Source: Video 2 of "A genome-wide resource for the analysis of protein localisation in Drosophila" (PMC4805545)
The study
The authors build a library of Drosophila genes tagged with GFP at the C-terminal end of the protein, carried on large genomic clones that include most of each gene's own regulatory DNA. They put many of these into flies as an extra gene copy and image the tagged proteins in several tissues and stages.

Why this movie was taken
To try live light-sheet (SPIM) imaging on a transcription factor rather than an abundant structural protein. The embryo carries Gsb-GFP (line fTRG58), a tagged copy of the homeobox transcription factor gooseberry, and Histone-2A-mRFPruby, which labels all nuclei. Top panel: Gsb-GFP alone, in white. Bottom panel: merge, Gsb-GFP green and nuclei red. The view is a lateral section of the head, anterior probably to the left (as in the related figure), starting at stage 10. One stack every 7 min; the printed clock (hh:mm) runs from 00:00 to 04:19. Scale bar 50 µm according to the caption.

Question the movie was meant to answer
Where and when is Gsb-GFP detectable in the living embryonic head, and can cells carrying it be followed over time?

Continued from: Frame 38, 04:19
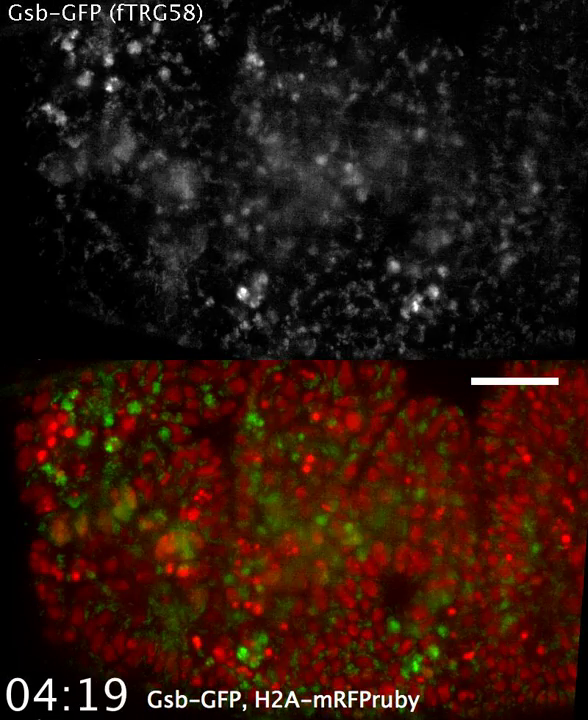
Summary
Gooseberry is a nuclear transcription factor that, in other work, maintains *wingless* expression and gives neuroblasts row identity. In this head, Gsb-GFP marked restricted groups of H2A-labelled nuclei from the first stack (00:00). An anterior cluster was clear at 00:14–00:28, cells on both sides of the furrow by 00:42, and a front oblique row, a file of dim nuclei at 00:49, was bright by 01:10. Most early appearances reflected a shifting section, not switching on; real accumulation is likely only in the front row. The domains kept Gsb while the ectoderm moved: at 01:45 they formed a cluster, a compact wedge and two stripes separated by Gsb-poor cells. Gsb-positive cells probably divided in the rear stripe (00:49), the patch ahead of the furrow (03:23) and the front row (03:23, 03:44), where GFP spread around condensed H2A as if Gsb left mitotic chromatin. After about 02:00 a second groove appeared, and from 03:30 to 04:19 the posterior block moved forward and shortened, probably as a gnathal lobe. Compact H2A bodies, rising from about 02:50, suggest cell death. By 04:19 nuclear Gsb was secure only in the front row and, more weakly, the patch ahead of the furrow.

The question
Partly answered. Gsb is detectable from 00:00, but the full pattern of an anterior cluster and three oblique or dorsoventral groups is best seen from 01:10 to 02:20 (01:45 above). Segment identities remain guesses without a second marker, and onset precedes the movie or is hidden by sectioning. Domains can be followed for hours, the front row and the patch ahead of the furrow to 04:19. Single cells could be followed only briefly: provisionally in the anterior cluster (00:21–00:28), and one front-row nucleus from about 02:13 to 02:41. No division was traced to daughters, and because GFP spreads out of the chromatin in mitosis, 7 min sampling can lose a dividing cell. Late haze and non-nuclear bodies prevent deciding whether fading domains lost Gsb.

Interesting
1. Compact H2A-bright bodies roughly quadruple between 02:34 and 04:19, and GFP-bright clumps without matching nuclei gather ventrally by 04:19. They could be apoptotic corpses and phagocytes carrying autofluorescent debris. In other work, Dcp-1-positive dying cells appear in mandibular and maxillary neuroectoderm by late stage 11 and increase by early stage 12 (PMC4852520). Similar bright clumps, some with dark centres, appear in the authors' movie of Gsb-n-GFP, so they are not peculiar to Gsb. Death is fairly likely, phagocytosis less so; phototoxicity could contribute. Test with a caspase reporter, a macrophage marker, an embryo without GFP and a lower light dose.

2. Nuclei surround a hollow in the posterior lobe (03:51–04:05), which then shrinks. It could be salivary placode invagination, but it is broad for an early pit and a space crossing the section would look similar. Confidence is low. Test with a membrane marker, the salivary marker Fkh or CrebA, and the full image volume.

3. The front row's GFP/H2A ratio roughly doubled between 00:42 and 01:10 with little change in the number of positive nuclei, while the stripes beside the furrow changed by only about a tenth. Gsb may accumulate later here than in neighbouring domains. Confidence is moderate because depth also changed. Test by measuring the ratio per nucleus in registered volumes, alongside *gsb* transcription by MS2 imaging.

